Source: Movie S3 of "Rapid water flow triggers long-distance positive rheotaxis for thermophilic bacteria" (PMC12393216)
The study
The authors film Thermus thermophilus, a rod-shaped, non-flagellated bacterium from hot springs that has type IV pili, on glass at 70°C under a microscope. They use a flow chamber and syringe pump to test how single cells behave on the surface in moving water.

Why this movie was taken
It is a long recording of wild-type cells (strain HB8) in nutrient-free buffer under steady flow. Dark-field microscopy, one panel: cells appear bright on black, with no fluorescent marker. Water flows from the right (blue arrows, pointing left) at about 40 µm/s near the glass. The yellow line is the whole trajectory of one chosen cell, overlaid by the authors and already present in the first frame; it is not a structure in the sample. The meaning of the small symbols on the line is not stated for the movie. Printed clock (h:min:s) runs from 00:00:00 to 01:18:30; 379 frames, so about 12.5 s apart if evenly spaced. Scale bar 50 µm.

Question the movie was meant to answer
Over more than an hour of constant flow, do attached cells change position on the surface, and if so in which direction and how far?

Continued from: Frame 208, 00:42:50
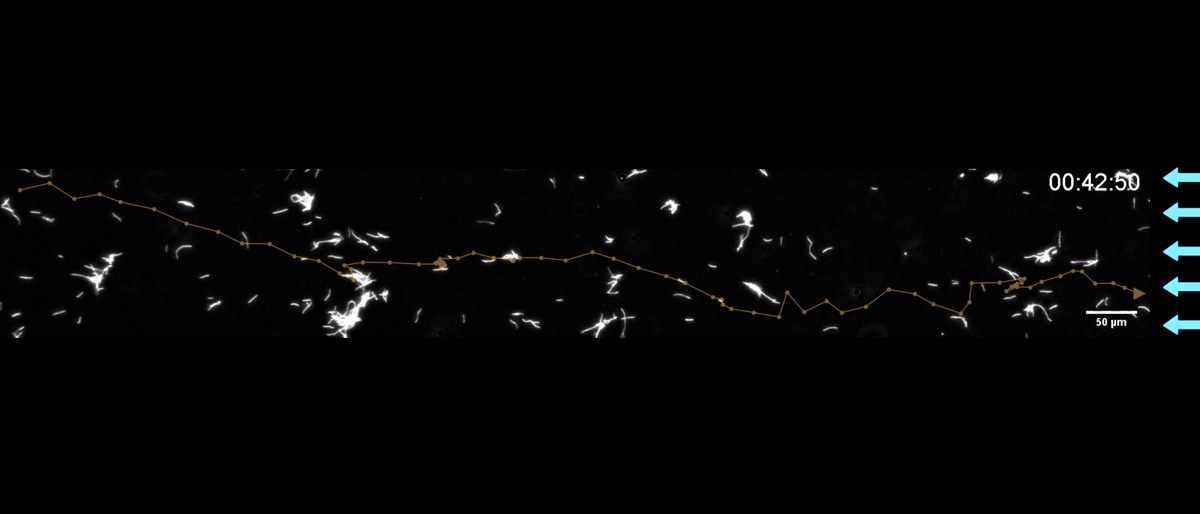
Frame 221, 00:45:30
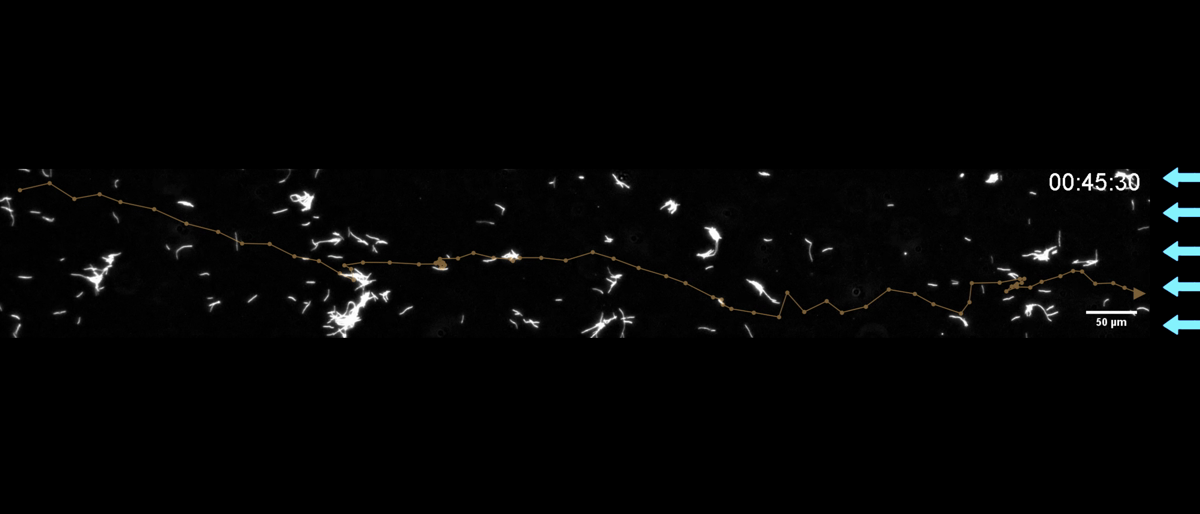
The clump's hold on the glass weakens further. It slips about 9 µm downstream in the first 90 s, then roughly 23 µm in the next 70 s (over 0.3 µm/s). The neighbouring dense bundle and a nearby single rod stay put, so its own attachments are probably failing rather than the current strengthening. The clump also shifts some 15 µm across the flow, toward its filament's far end. Drag alone should not do that, so filament tension or unevenly pulling pili may contribute. The far end still leads downstream, covering nearly 40 µm; late on, the filament bends into a hook, its splayed rods gathering into a trailing, roughly flow-aligned tail, as drag would favour.

Single cells keep their own course. The authors' tracked cell climbs roughly 35 µm upstream in 90 s (about 0.4 µm/s), then meets a motionless rod and stops with it for the rest of the interval, another halt on contact. Another short rod advances about 12 µm upstream, then reverses by a similar distance, turning repeatedly, perhaps as its active pole or grip changes.

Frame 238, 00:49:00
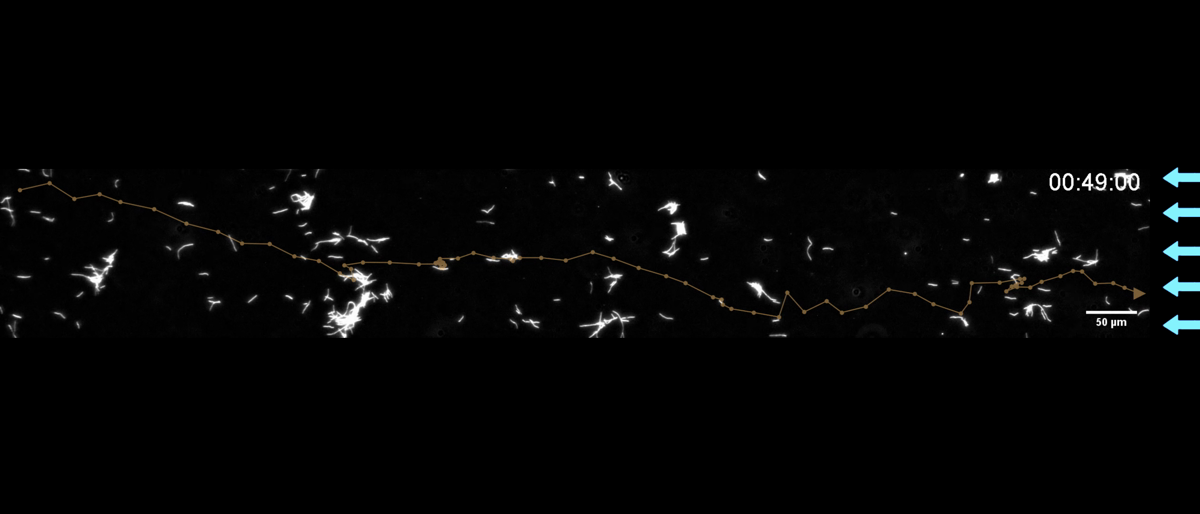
The filament regains a hold on the glass while the clump keeps sliding toward it, reversing their roles. The far end first runs about 27 µm downstream in 80 s, straightening the filament, then nearly stalls, covering only about 5 µm in the next 130 s. Over the whole interval the clump slips about 33 µm, easing from roughly 0.18 to 0.14 µm/s, below its late burst. As it closes the gap, the filament buckles and its rods splay into a triangle. New pilus contacts at the far end probably cause the stall, though passive sticking would look similar.

A short rod beside them drops about 9 µm downstream, then drifts sideways and slightly upstream, turning repeatedly, so it is steering rather than sliding. The authors' tracked cell leaves the motionless rod it had joined, about two minutes after meeting it, and climbs some 55 µm upstream by 00:49:00 (near 0.36 µm/s). Nearby, what looks like a linked pair parts: one rod heads upstream, while the other probably travels about 45 µm downstream, mostly in a burst, then slows as if its grip is restored.

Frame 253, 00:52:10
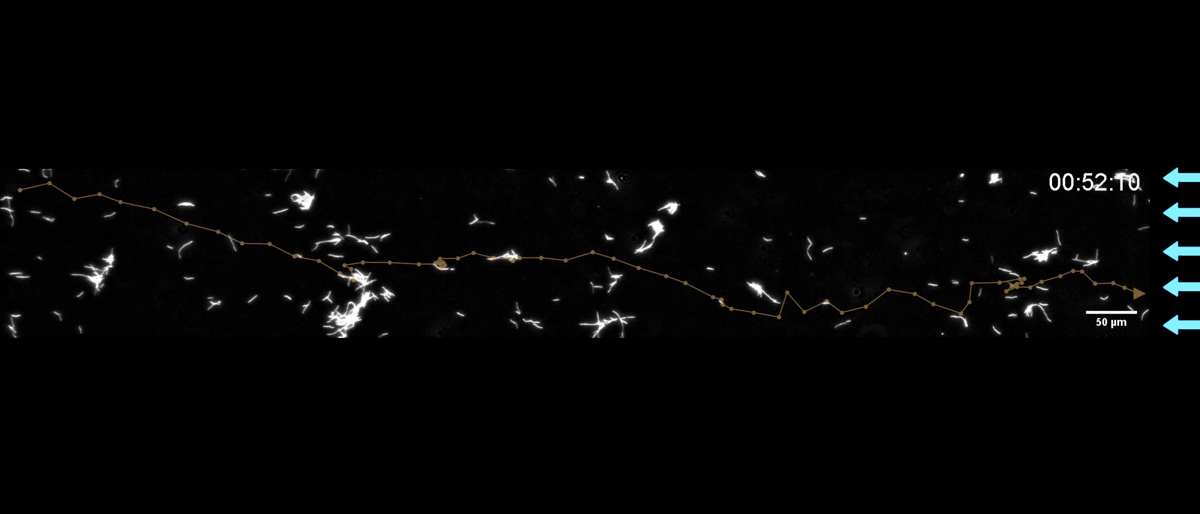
The filament's renewed hold fails, so it was only a temporary brake. For the first 90 s its far end creeps only about 4 µm downstream; then it releases and covers roughly 23 µm in 100 s (about 0.23 µm/s). The clump slips about 23 µm overall, from roughly 0.08 µm/s early to 0.15 µm/s later, probably because the far end no longer resists. The triangle of rods opens at one corner around the time the hold gives way, then folds into a slim oblique bundle leading downstream. Broken cell-to-cell contacts could explain the opening, and drag the folding, though pulling between cells may help. The neighbouring dense bundle still does not move, so grip differs between groups in the same current.

A short rod just upstream of the pair holds its place for about two minutes, then moves roughly 10 µm across the flow in 60 s with little downstream loss. Drag would not carry it sideways, so its pili are probably pulling it there. The authors' tracked cell also steers: it zigzags some 20 µm across the flow while gaining about 50 µm upstream (0.27 µm/s).

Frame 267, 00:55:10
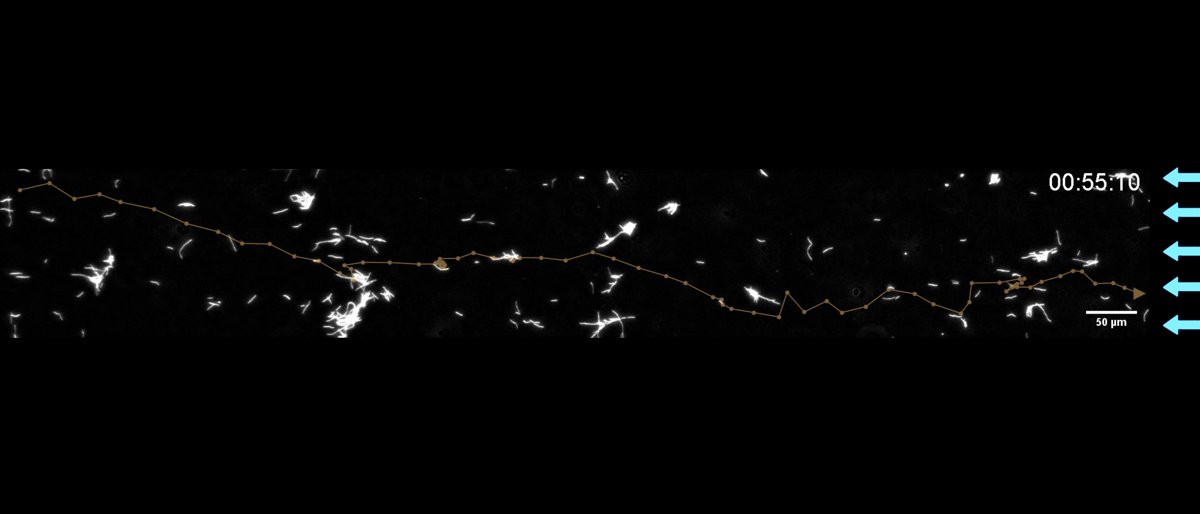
The filament now trails downstream as a taut leader of its sliding clump. Its far end first runs about 17 µm in 60 s (near 0.3 µm/s), ahead of the clump, as the filament straightens and its rods fold together; both then slide at about 0.15 µm/s. The clump covers about 26 µm overall. Drag probably stretches the loosened filament, then carries both parts. A small V-shaped pair of rods stays put as the filament reaches and overlaps it, so the pair's hold on the glass is not broken.

Single cells still move upstream. The authors' tracked cell gains about 65 µm (0.36 µm/s), following the line through a sideways detour. A longer two-part rod climbs close beside it at a similar pace for much of this time, so upstream movement is not confined to short rods. Elsewhere, a short rod leaves a motionless neighbour, shifts about 8 µm upstream while pivoting, and joins a branched group, probably by pilus pulling.

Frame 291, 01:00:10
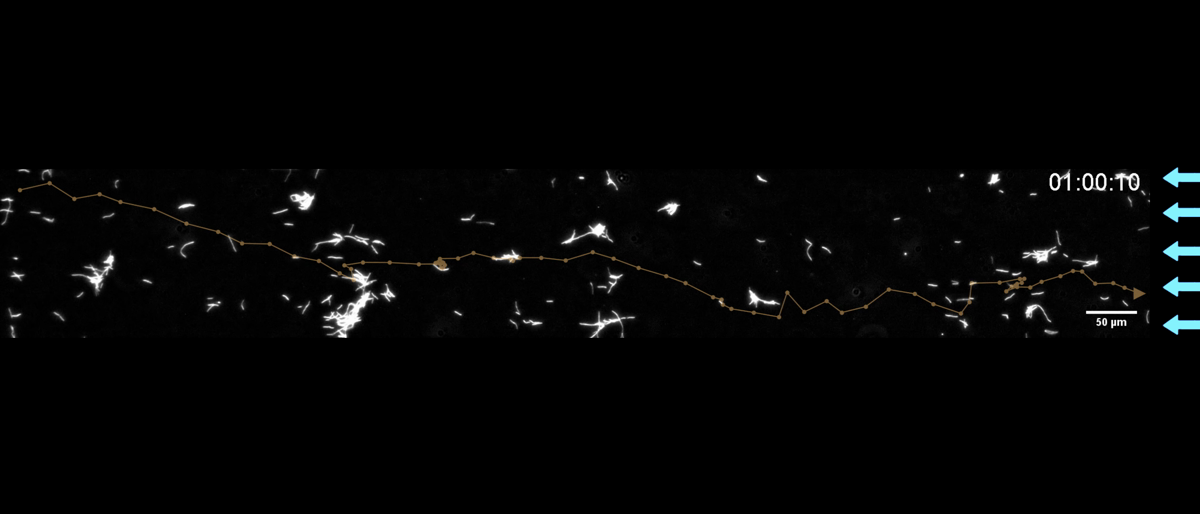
The clump and filament keep sliding, but more slowly: the clump slips about 29 µm downstream at a steady 0.1 µm/s. The filament's far end covers about 33 µm, moving more slowly from 56:00 to 57:40 and then faster, so its grip probably still catches and releases. The V-shaped pair again holds firm. Filament and then clump pass over it, leaving its rods at the clump's upstream edge, turned but hardly displaced. The pair's hold on the glass therefore resists both current and contact, whereas the clump's many cells do not give it a secure anchor.

The authors' tracked cell gains about 85 µm upstream in 300 s. It runs onto a stationary flow-aligned rod near 57:40, crosses to the next group, then cuts more than 30 µm across the flow. The long two-part rod gains about 75 µm beside it.

Farther upstream of the clump, what appears to be one rod travels about 85 µm downstream in 200 s, oblique then crosswise, while shifting some 30 µm across the flow. That sideways course suggests pili still steer it at 0.4 µm/s.

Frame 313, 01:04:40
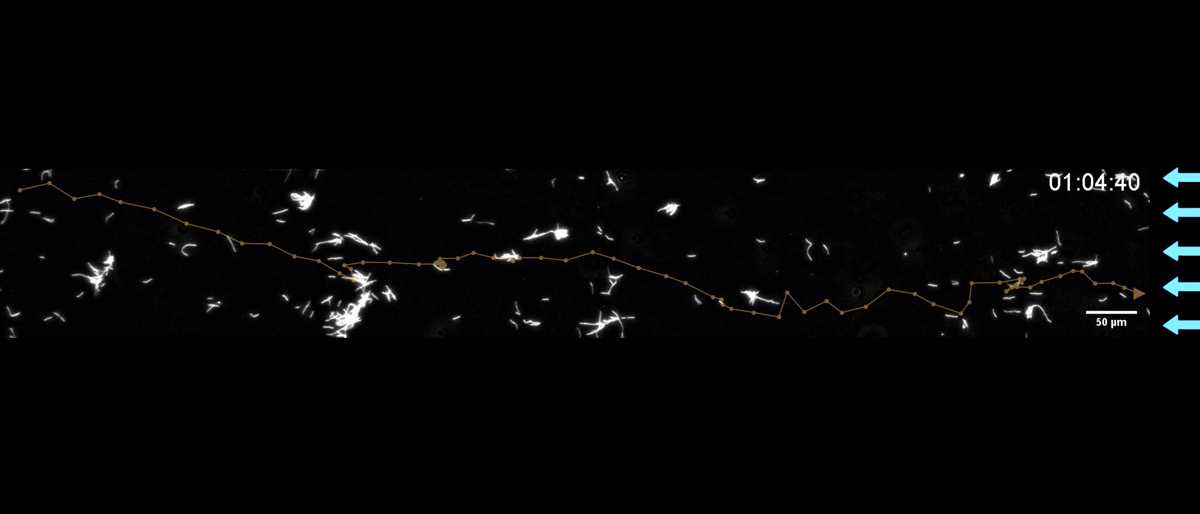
The clump's grip weakens again, and the filament no longer slips and catches separately from it. Both slide about 36 µm downstream, the clump at roughly 0.07 µm/s for the first 80 s and then about 0.15 to 0.17 µm/s. Clump and far end keep a nearly constant spacing while the linking filament swings closer to the flow axis, as drag on a loosely held body would favour. The sudden doubling probably reflects lost attachments, since the neighbouring groups stay in place.

The V-shaped pair is left behind with an extra small rod beside it. One arm stays fixed, but the other pivots and shifts about 5 µm downstream, opening a gap, so the pair's joint hold was less permanent than earlier notes implied.

The authors' tracked cell climbs about 45 µm in 100 s, reaches a loose group of rods near 01:01:50 and stops among them, again a halt on contact. The short rod beside the branched group climbs about 5 µm upstream to touch it, backs off downstream while shifting across the flow, then climbs again to touch the group's other tip. Drag alone would not make it return, so pili are probably pulling it.

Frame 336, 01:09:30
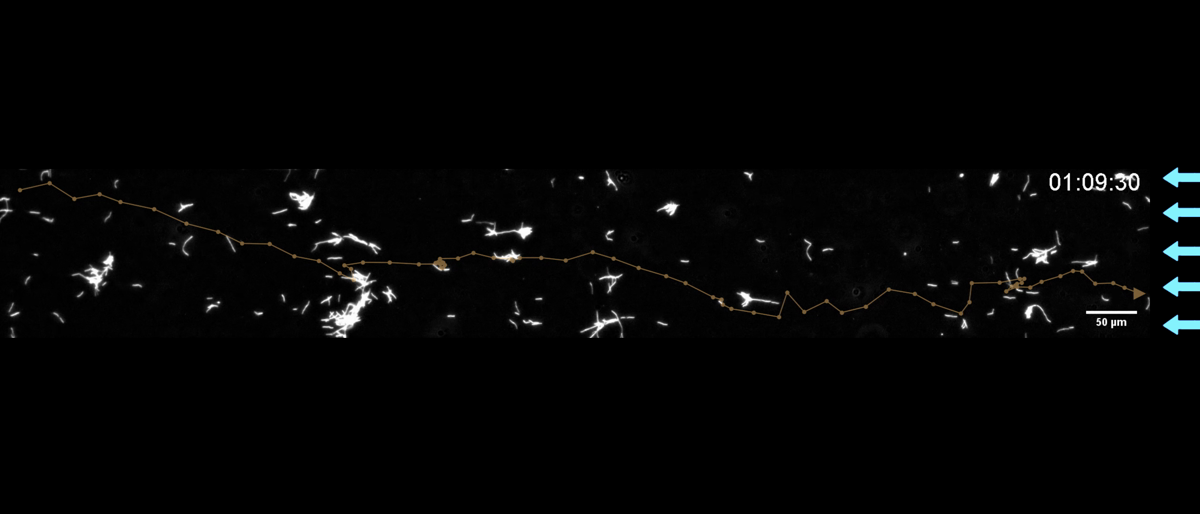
The clump and its filament now slide as one body and slow down, so their combined hold on the glass is partly recovering. The clump covers about 35 µm downstream, at about 0.14 µm/s until 01:06:20 and then close to 0.1 µm/s. The filament's far end keeps almost the same distance ahead of it. Between 01:05:30 and 01:06:20, just before the slowing, the rods at the far end open from a slim bundle into a fork and stay spread. Drag tends to fold loose rods downstream, so their pili probably hold them apart and may add grip, though new attachments under the clump could equally slow it. By 01:09:30 one spread rod reaches a pair of rods that has not moved; whether they bind is unclear.

A lone flow-aligned rod nearby creeps only about 6 µm downstream throughout (0.02 µm/s), so its grip resists drag far better. Another rod tumbles about 70 µm downstream in two minutes and ends against a branched group. The authors' tracked cell, still among the rods it joined, loses about 10 µm downstream, then turns and starts upstream again, so the halt is not simple sticking.

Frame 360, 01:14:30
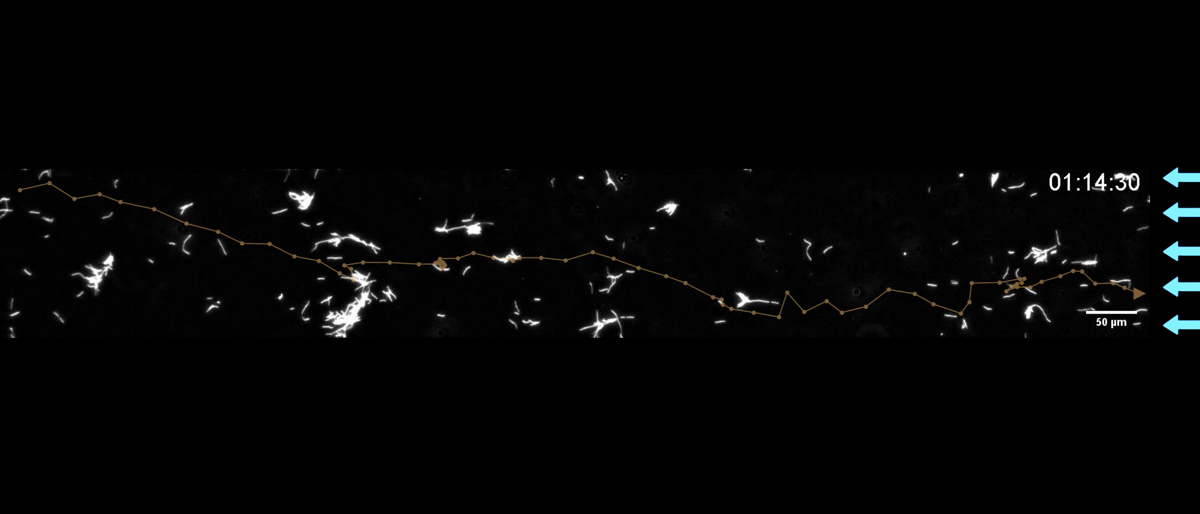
The clump loses the grip it had partly recovered. It and its filament slide about 50 µm downstream, at a mean near 0.17 µm/s against 0.1 before, in uneven steps that fit attachments failing and re-forming. The filament's rods remain spread without preventing this, which weakens the idea that the fork adds useful grip. The filament tip and then the clump sweep past a faint curved rod and a bent pair of rods, brushing or overlapping them, yet neither is carried along. Any contacts there are therefore too weak to tether the clump or to break the rods' hold on the glass.

Two short rods climb meanwhile. One gains about 60 µm at 0.2 µm/s, almost straight and flow-aligned, as expected if pili keep pulling from its upstream pole. The other, the authors' tracked cell, frees itself from its group after some eight minutes and gains about 65 to 70 µm. A third rod instead travels roughly 50 µm downstream in the last 150 s, mostly oblique and turning, so it is still attached. A fourth loses about 8 µm, tilting, then regains most of it, probably as its pili catch and retract again.

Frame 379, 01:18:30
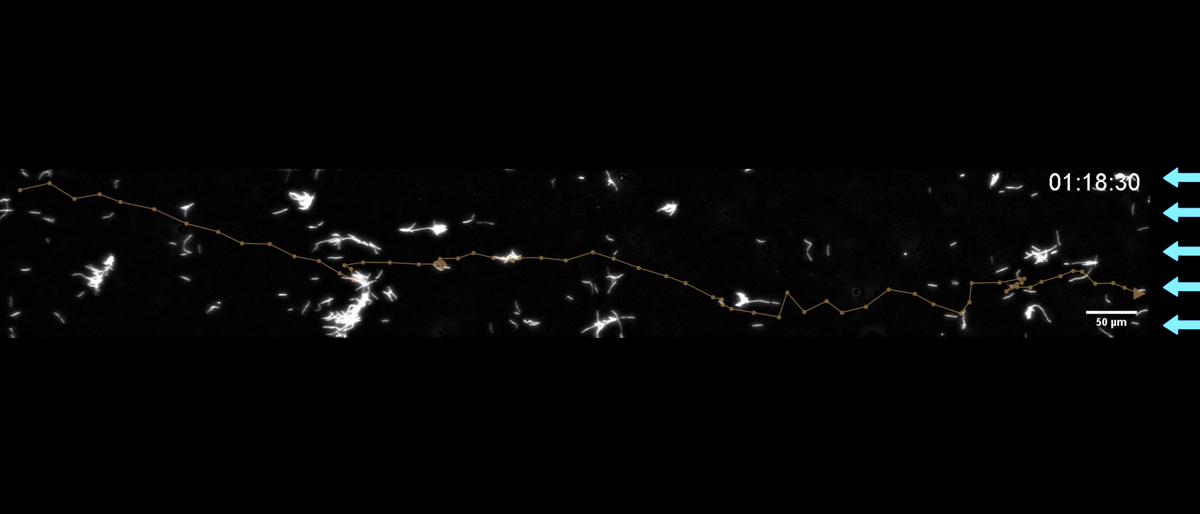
Gripping and slipping continue to the end. The clump and filament slide about 34 µm downstream as one body, easing from roughly 0.15 to 0.1 µm/s after 01:17:10. The splayed rods have largely folded by then, so a spread fork is not needed for slowing; attachments under the clump are the likelier brake. The bent pair it brushed is left behind, unmoved.

A curved rod drops about 22 µm in 40 s to two stationary rods, lingers over a minute, then apparently leaves downstream at 0.4 µm/s. Contact probably held it only briefly. Farther upstream, a hooked rod travels about 25 µm downstream and stalls against a flow-aligned rod.

The tracked cell gains its last 55 to 60 µm, passing the hooked rod, and reaches the arrowhead as the recording ends. The arrowhead therefore marks the upstream end, and the cell has gained about 1.1 mm against the flow, a mean of 0.24 µm/s. It spent roughly 28 of the 78 minutes halted beside other cells, so it climbed at nearly 0.4 µm/s between halts. Sustained pilus pulling can thus outdo drag, although many neighbours moved downstream or stayed put.

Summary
*T. thermophilus* cells on glass balance grip against drag. Type IV pili, known from other work to pull mainly from the poles, probably provide both anchorage and movement; none are visible here. From the first minutes (00:02:40), single rods climb upstream, mostly at 0.2 to 0.45 µm/s, while others move downstream, shift sideways, pivot or stay put. Downstream travel is usually near 0.2 to 0.4 µm/s, about a hundredth of the water speed, so those cells are still attached.

Groups behave differently. Several dense clusters hold position to the end, although their member rods rearrange. One clump carrying a filament starts slipping at about 00:15:00 and loses roughly 420 µm by 01:18:30. A chain of rods briefly tethers it until the link breaks at about 00:38:40. The freed filament then swings downstream by 00:42:50, regrips near 00:46:50, and releases again by about 00:50:30. From 00:55:10 it leads the sliding clump.

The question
Yes, attached cells change position, and those that travel go upstream more often than down. The authors' tracked cell starts at the line's downstream end and reaches the arrowhead in the last frame: about 1.1 mm upstream at a mean of 0.24 µm/s. It halts beside other cells for about 28 minutes in all, the longest halt lasting eleven (00:19:00 to 00:29:50), and climbs at nearly 0.4 µm/s between halts. This agrees with the more than 1 mm per hour at 0.4 µm/s reported for this species (PMC12024867). Inside groups its identity rests on the authors' line.

Across the field, 59 single-rod tracks ended more than 15 µm upstream, 32 more than 15 µm downstream, and 140 within 5 µm of their start. Rods appearing shorter than 10 µm were 46 up to 8 down; longer ones were 13 up to 24 down. Tracks break at contacts, so some cells count twice. In the study's movie with flow switched on, short rods moved both ways before flow (11 up, 9 down) and mostly upstream after it (35 to 5), so the bias in short rods depends on flow.

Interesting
1. One clump slid about 420 µm downstream while single cells near it climbed. Uncoordinated pulling, or drag on cells lifted off the glass, could make groups poor climbers. The slide is certain, the cause is not, and other clusters held firm. Test: compare drift with cluster size and flow speed, and in pilus-less and retraction-deficient mutants.

2. Short, flow-aligned rods mostly climb, while longer or oblique ones more often lose ground, though at least one long rod climbed beside the tracked cell (00:55:10 to 01:00:10). Cells held upright by one pole are reported to align with flow before climbing (PMC12024867), so apparent shortness may partly be tilt, and rods lying flat may pull from both poles. The length difference is measured; the mechanism is a guess. Test: measure tilt and label pili or motor ATPases while tracking direction, with and without flow.

3. Cell-to-cell links broke before the hold on glass did: the chain stayed when the filament tore free, and the bent pairs stayed as the clump passed. The tracked cell also halted at, then left, several neighbours. This may let cells leave groups without washing away. I am fairly sure of these few cases. Test: raise flow stepwise, scoring which contact fails first, in pilus and surface-matrix mutants.

